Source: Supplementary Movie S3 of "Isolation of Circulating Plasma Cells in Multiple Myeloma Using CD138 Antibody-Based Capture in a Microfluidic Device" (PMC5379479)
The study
The authors build a chip with 16 parallel channels whose walls are coated with antibody against CD138, a plasma cell surface marker. They test it with cultured cells, then with blood and bone marrow samples. Channels are 900 µm wide; the upper surface carries herringbone grooves, 40 µm deep and at 45° to the channel axis, meant to mix the flow and bring cells to the walls.

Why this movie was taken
It belongs to the tests with spiked blood. Human myeloma cells (line RPMI-8226), pre-labelled with a fluorescent dye (CellTracker green), were added to healthy donor whole blood with no pre-processing and pumped through a channel. A companion movie uses blood after Ficoll fractionation. Blood cells, mostly red cells, are not labelled. For spiked blood the stated settings are 20 µg/mL antibody and 20 µL/min. Single greyscale view, 12 frames; frame interval and scale are not given. Flow direction is not stated.

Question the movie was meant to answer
How do labelled plasma cells behave in the coated channel when carried in unprocessed whole blood?

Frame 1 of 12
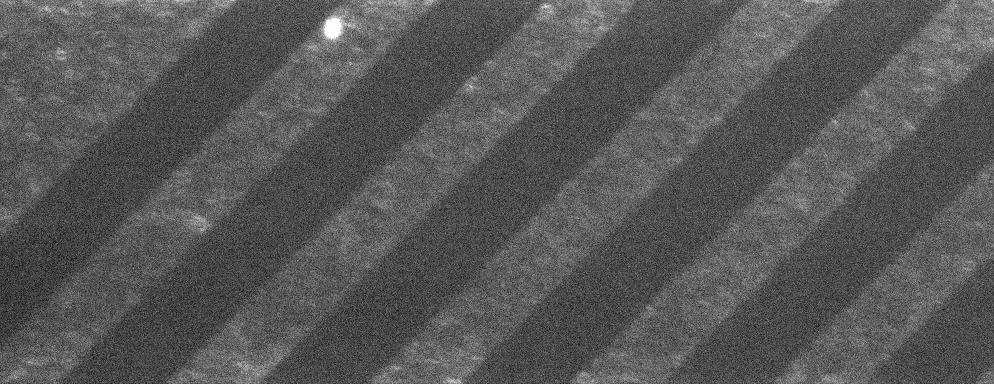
A myeloma cell in this channel must reach an antibody-coated wall through a dense crowd of red cells, then bind firmly enough to resist the flow. Plasma cells carry CD138 (syndecan-1), a heparan sulfate proteoglycan, densely on their surface. Red cells lack it, so the coating should hold RPMI-8226 cells while the blood passes. Capture requires contact long enough for several antibody–CD138 bonds to form before shear pulls the cell away. Whole blood could hinder this by crowding the wall, or help: in blood vessels, deformable red cells gather centrally and push larger, stiffer white cells outward. Soluble CD138, which can be shed into plasma, could also compete for antibody. The herringbone grooves stir the stream, bringing cells toward the walls.

One RPMI-8226 cell is evident now, its CellTracker signal compact and far brighter than anything around it, near the edge of a lighter band. The unlabelled blood appears only as faint, streaky texture in these bands; the alternating bands follow the oblique grooves, probably because blood depth alters absorption and background light. The cell's round, unsmeared image suggests it moves little during the exposure, but one frame cannot separate attachment from slow travel or rolling.

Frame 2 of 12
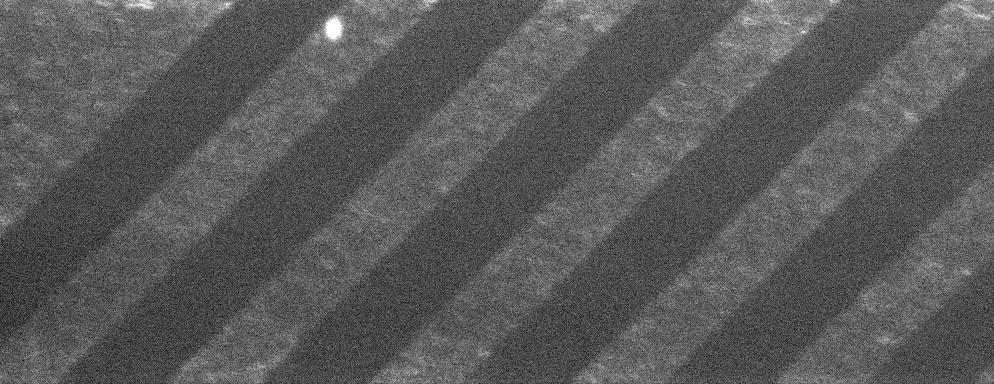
The myeloma cell is holding its place while the blood around it changes. The RPMI-8226 cell stays beside the same groove edge, still compact and bright. Meanwhile, the faint blood texture has been replaced: a diffuse bright wisp further along the same band is gone, and new streaks appear near one side of the view. Red cells therefore seem to be moving past a stationary cell, which weakens the slow-travel and rolling alternatives from the first note, since both should have displaced it along the channel. The unknown frame interval means a very slow creep cannot yet be ruled out.

The likeliest explanation is that many antibody–CD138 bonds share the drag, so that when one lets go the others hold and it can re-form. The movie does not show these bonds. Non-specific sticking, or shelter in slower flow at a groove corner, could also hold the cell. No second labelled cell is clearly seen arriving.

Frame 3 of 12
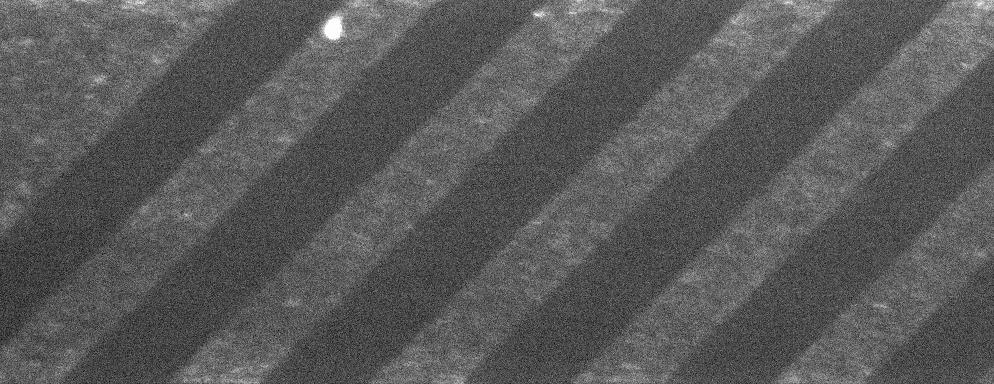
The RPMI-8226 cell keeps its hold at the same groove edge through a third frame, while the blood texture around it is again replaced. Persistent attachment is now the better reading, although this still cannot distinguish antibody–CD138 bonds from non-specific sticking. Its bright outline is slightly broader, with a short taper on one side. Drag could be deforming the anchored cell, or passing material could overlap it, but one frame's difference is too small to call spreading.

A smaller, dimmer spot appears in the next lighter band near the same side of the view, with fainter specks elsewhere. These could be labelled cells deeper in the blood, dye-bearing fragments or weakly fluorescent blood cells. Haemoglobin strongly absorbs blue and green light, so red cells would dim a myeloma cell deep in the stream. The held cell's brightness therefore probably means little blood lies between it and the lens, and other labelled cells could be passing undetected.

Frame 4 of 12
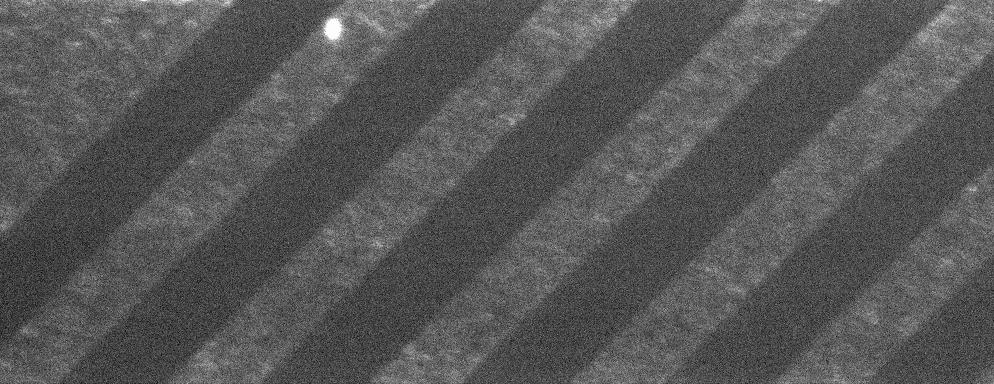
The RPMI-8226 cell remains anchored while red cells keep streaming past, so its attachment withstands ongoing drag, with no visible creep along the groove edge. Its outline is compact again and the short taper has gone, which weakens the idea from the third note that drag was deforming it. Passing material overlapping the cell is now more likely, and there is no sign of spreading.

The dimmer spot in the neighbouring band has disappeared. Whatever it was, it did not stay bound there, or it has been hidden by blood; it cannot be counted as a second capture.

Several fresh blood streaks lie across the groove axis rather than along it. If these are motion trails, some of the blood is crossing the grooves as it travels, but still frames cannot show which way. The held cell therefore probably meets repeated red-cell contacts, although shelter at the groove edge could still lessen their force.

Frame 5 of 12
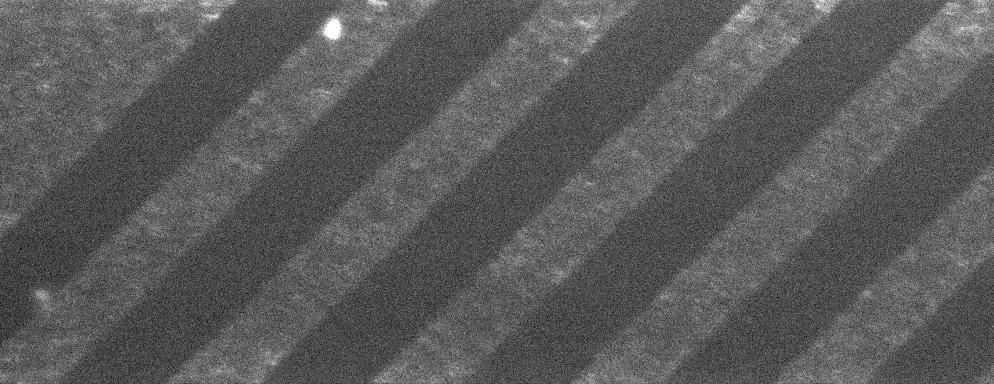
A second labelled myeloma cell has probably entered the view while the first stays bound. A dim, slightly elongated spot now lies further along the same groove edge, where only ordinary blood texture was visible one frame ago. Its weaker, blurred signal would fit an RPMI-8226 cell deeper in the blood, where haemoglobin absorbs and red cells scatter its light, or one smeared by movement during the exposure. A fragment or weakly fluorescent blood cell remains possible. One appearance shows arrival, not capture, since the dim spot of the third frame was gone by the next.

The first cell keeps its position and compact outline, so its adhesion still outlasts the drag. Brighter blood patches now cluster along one side of the view across several bands, and texture elsewhere has changed again, so blood is still flowing. Those patches may be passing clumps of blood cells, but nothing there stands out as a labelled cell.

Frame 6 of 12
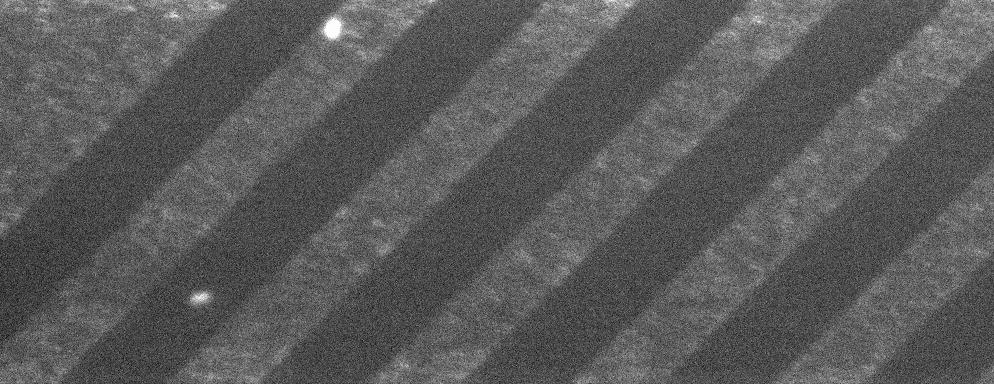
A second labelled myeloma cell is probably travelling with the blood, uncaptured, past the one that is held. The dim spot has gone from its groove edge, and a brighter one lies in the next darker band, about eight cell lengths away at about 45° to the grooves, which fits transport along the channel axis. It could be a different cell, but this one lies at nearly the same distance across the channel. Its elongation suggests movement during the exposure. The streak is turned about 13° from the channel axis towards the groove direction, so the cell may be moving slightly along the groove at this instant.

The stronger signal makes a labelled cell likelier than a fragment or weakly fluorescent blood cell. The cell has probably risen towards the lens or has less haemoglobin-rich blood in front of it.

The first cell has not moved, so two cells in the same stream now behave differently, as expected if capture needs wall contact lasting long enough for bonds to form. The passing cell may be off the wall, or touching it too briefly; the frames cannot separate these.

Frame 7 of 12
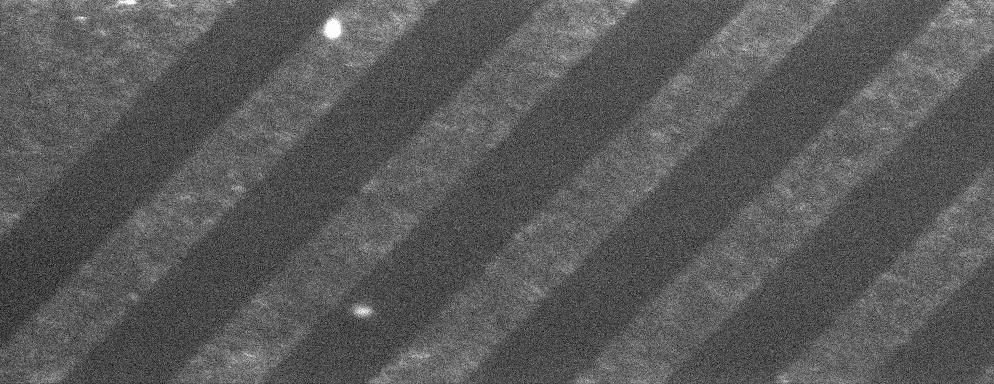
The second myeloma cell is being carried on by the blood without being captured. A spot of much the same size, brightness and elongation now lies about eight cell lengths further along the channel axis, one lighter band beyond its last position, so it is very probably the same RPMI-8226 cell. It has shifted across the channel by about one cell width, away from the held cell's side. The cell has covered nearly a whole groove repeat in this step, so opposite sideways pushes within it could have partly cancelled. Its similar signal suggests it is at roughly the same depth as before.

Without the frame interval, its speed cannot tell free flow from fast rolling or brief, failed contacts with the antibody. The first cell stays fixed, so its bonds or other adhesion still resist the drag.

Two brighter, short streaks, stretched along the flow, have appeared near the edge of the view upstream of the held cell. They could be further labelled cells passing, or blood clumps.

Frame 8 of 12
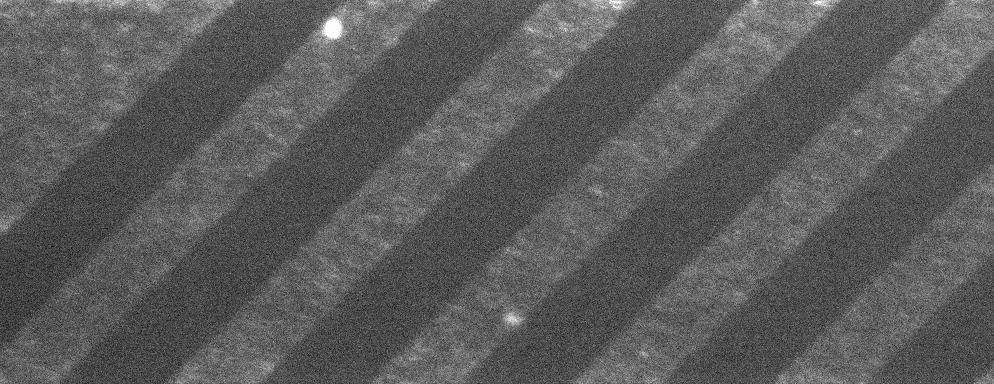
The uncaptured myeloma cell is still being carried along the channel, at a nearly steady pace. Its new position is about seven or eight cell lengths further downstream, close to the previous step if the frames are evenly spaced, with less than half a cell length of sideways drift. Matching steps argue against stop-and-go tethering, in which bonds form and break and the cell lurches. Free transport away from the wall is therefore likelier, although smooth rolling cannot be excluded.

The cell looks dimmer, rounder and fuzzier as it crosses a lighter band. Because its pace has hardly changed, it has probably moved out of focus or behind more blood, rather than slowed.

The two upstream streaks are gone, so whatever made them was not captured there. Other short streaks near the same side of the channel cannot be matched to them. The held cell remains fixed, and it is still the only attachment this movie supports.

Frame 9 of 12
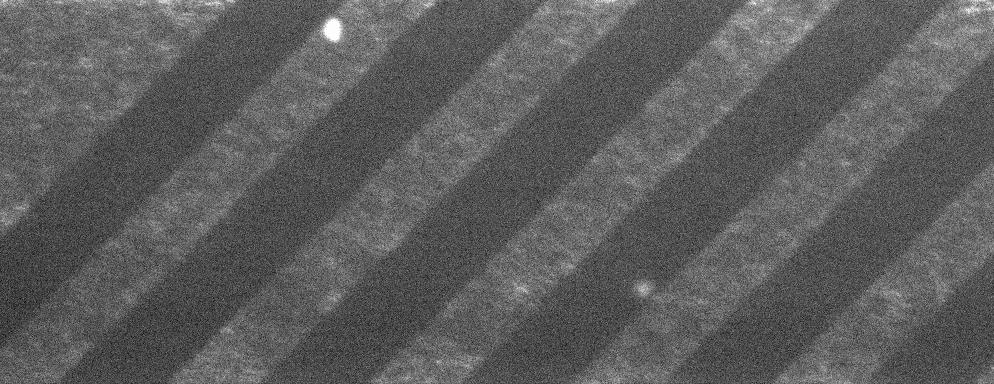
The herringbone grooves are probably steering the uncaptured myeloma cell as the blood carries it on. The RPMI-8226 cell, probably the same one, has advanced another six to seven cell lengths, slightly less than before if the frames are evenly spaced. It has also moved about two cell widths sideways, toward the held cell's side of the channel, reversing its slight drift the other way over the previous two steps. In this step it has crossed just one darker band, and it moved sideways in that band's upward-sloping direction, along the groove axis. That fits fluid near a grooved surface being deflected along the grooves, where resistance is lower. Red-cell collisions could also displace it, but they are not required: in the authors' companion movie in buffer, a free labelled cell is carried along a groove with no red cells around it.

The cell's signal is weaker, rounder and more diffuse at the edge of the darker band. Because it still travels far, a change in depth or more overlying blood is likelier than slowing, so the cell may be moving vertically as well. Such stirring could eventually bring it to antibody, but no arrest is seen. The held cell stays anchored.

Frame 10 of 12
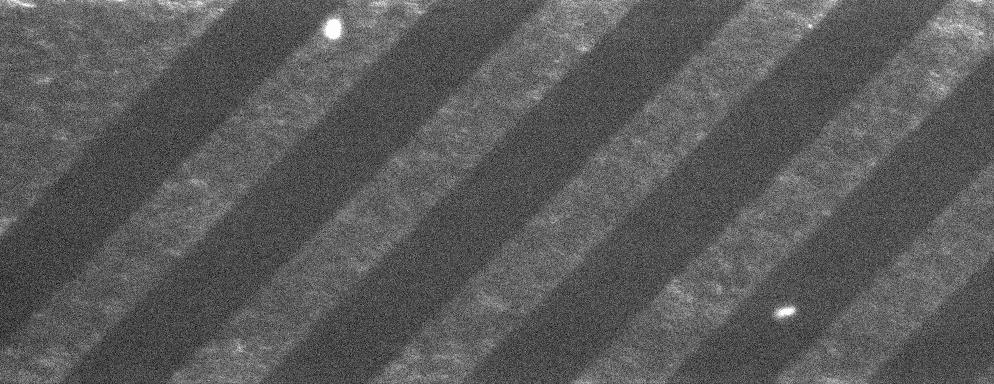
The uncaptured myeloma cell is still travelling with the blood and has probably shifted depth again. An RPMI-8226 cell, most likely the same one, lies about seven cell lengths further downstream in the next darker band, and its signal is bright, sharp and elongated again. A change this large without slowing fits movement toward the focal plane or out from behind absorbing red cells. A different labelled cell cannot be excluded.

Its sideways shift has reversed, by one and a half to two cell widths away from the held cell's side, and this time it has crossed a lighter band. The streak itself, though, tilts about 14° toward the groove direction, opposite to that net shift. The darker bands are probably the grooves, since the lighter bands match the broad ungrooved stretch upstream. The cell is then probably weaving: carried along each groove, and pushed back across the surface between them. Blood streaks in the lighter bands tilt that second way, across the grooves. In the companion movie in buffer, a free cell also goes along a groove and back in the gap between, so red-cell collisions need only add scatter.

Changing depth has still not led to arrest, while the first cell remains fixed.

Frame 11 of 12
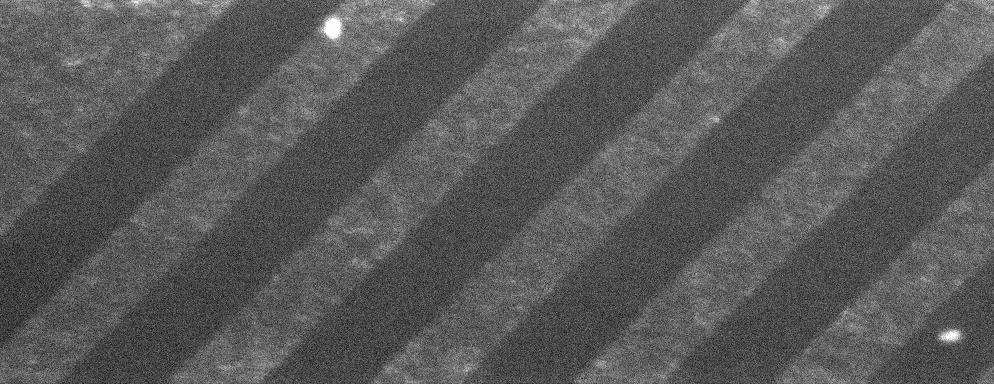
The uncaptured myeloma cell is still being carried downstream, now close to leaving the view without arresting. Very probably the same RPMI-8226 cell, it has crossed a whole lighter band and entered the next darker one, about eight of its own lengths further on, its longest step yet if the frames are evenly spaced. This sustained pace still favours carriage off the wall over repeated tethering to antibody, though smooth rolling cannot be excluded. Its bright, compact signal is little changed, so it has probably returned to a similar depth or overlying blood thickness.

The cell has moved one and a half to two more cell widths away from the held cell's side, while its streak again tilts slightly toward the groove direction. Weaving still explains both: the tilt records its motion within a groove at this instant, and the net shift includes the return while crossing the lighter band. The cell passes nearly a whole groove repeat between frames, so frame-to-frame shifts cannot show each swing. Red-cell collisions or a sustained sideways current could add to the drift.

The first cell remains anchored while the surrounding blood texture changes.

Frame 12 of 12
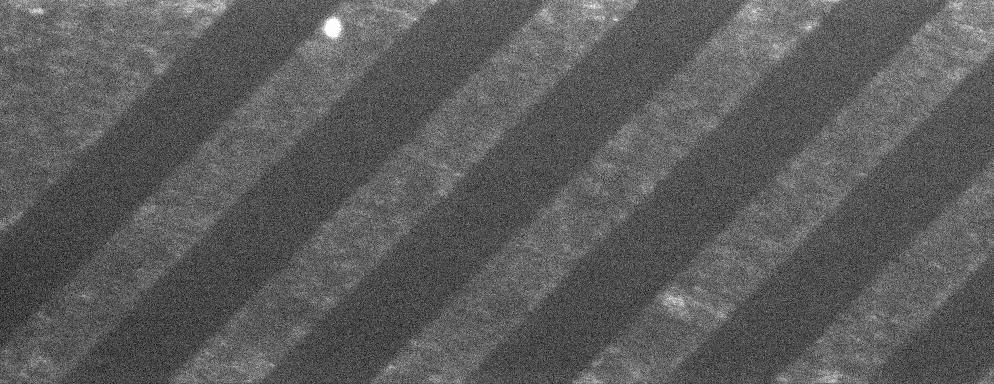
The uncaptured myeloma cell has very probably been carried out of the observed stretch by the blood. No comparable signal remains near its last position, and at its earlier pace one further step would take it well past the edge of the view. Capture there is unlikely, since a bound cell should still be visible unless overlying blood hid it.

The first RPMI-8226 cell stays fixed and bright at its groove edge, so its adhesion has outlasted the drag through all twelve frames. That fits multiple antibody–CD138 bonds sharing the load, but without an uncoated control, non-specific sticking remains possible. Its arrival was never seen.

A diffuse, irregular patch has appeared in a lighter band upstream of where the passing cell left. It could be a labelled cell blurred by depth and red cells, or a blood clump.

Whole blood therefore permits stable attachment here, yet a second cell can pass uncaptured. Two cells cannot give a capture efficiency.

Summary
Antibody-coated walls should hold a CD138-bearing myeloma cell if it touches them long enough to form several bonds, while red cells, which lack CD138, pass. One RPMI-8226 cell is already bound at a groove edge in frame 1 and stays there through frame 12, moving less than a tenth of its diameter while the blood texture around it keeps changing. Its arrival was not seen. A dim spot in frame 5 is probably the first view of a second labelled cell. From frames 6 to 11 this cell is carried along the channel in fairly even steps, if frames are evenly spaced, and it is gone by frame 12. If the groove spacing matches the companion movie in buffer, each step is roughly 0.2 mm. The cell drifts slightly away from the held cell's side to frame 8, swings toward it in frame 9, then moves away in frames 10 and 11, while its signal fades and recovers. The two cells are consistent with capture limited by wall contact, but the bonds themselves and the cells' depths are not visible. No interval is given, so times are frame numbers only.

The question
The movie answers it partly. In unprocessed whole blood, one labelled cell stays attached despite continuing flow (frames 1–12), while another very probably passes without arresting (frames 6–11, absent in 12). Stable attachment and uncaptured passage therefore occur in the same stretch. The movie does not show a cell being captured, prove that CD138 antibody holds the attached cell, or give an efficiency. An uncoated or control-antibody channel would be needed to exclude non-specific sticking. Cells hidden by blood may also have been missed, and the passing cell may have been off the wall or rolling smoothly.

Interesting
First, the travelling cell probably weaves over the grooves. Its one swing toward the held cell's side (frame 9) comes in the only step that crosses just a darker band; steps that include a lighter band give no such swing. Its streak tilts toward the groove direction well inside darker bands (frames 6, 10, 11), while blood streaks in lighter bands tilt the other way. In the companion movie in buffer, a free cell also runs along a groove and back between grooves, so red-cell collisions are not needed. I am fairly confident. Faster imaging of many cells in blood and buffer, in grooved and smooth channels, would test it.

Second, the cell is sharp and bright well inside darker bands (frames 6, 7, 10, 11) but dim and diffuse at band edges or in a lighter band (frames 5, 8, 9). The lighter bands match the broad ungrooved stretch upstream, so the darker bands are probably the grooves. The cell is then brightest where the channel is deepest, which argues against deeper blood simply hiding it; rising and sinking with each groove is likelier. I am moderately confident. Confocal depth tracking and diluted blood would test it.

Third, the held cell sits at a groove edge, and so do the bound cells in both companion movies. Local flow might bring cells to the wall or shelter them there. Confidence is low, because three chosen cells could be there by chance. Mapping many captured cells against the grooves, with flow simulation, would test it.

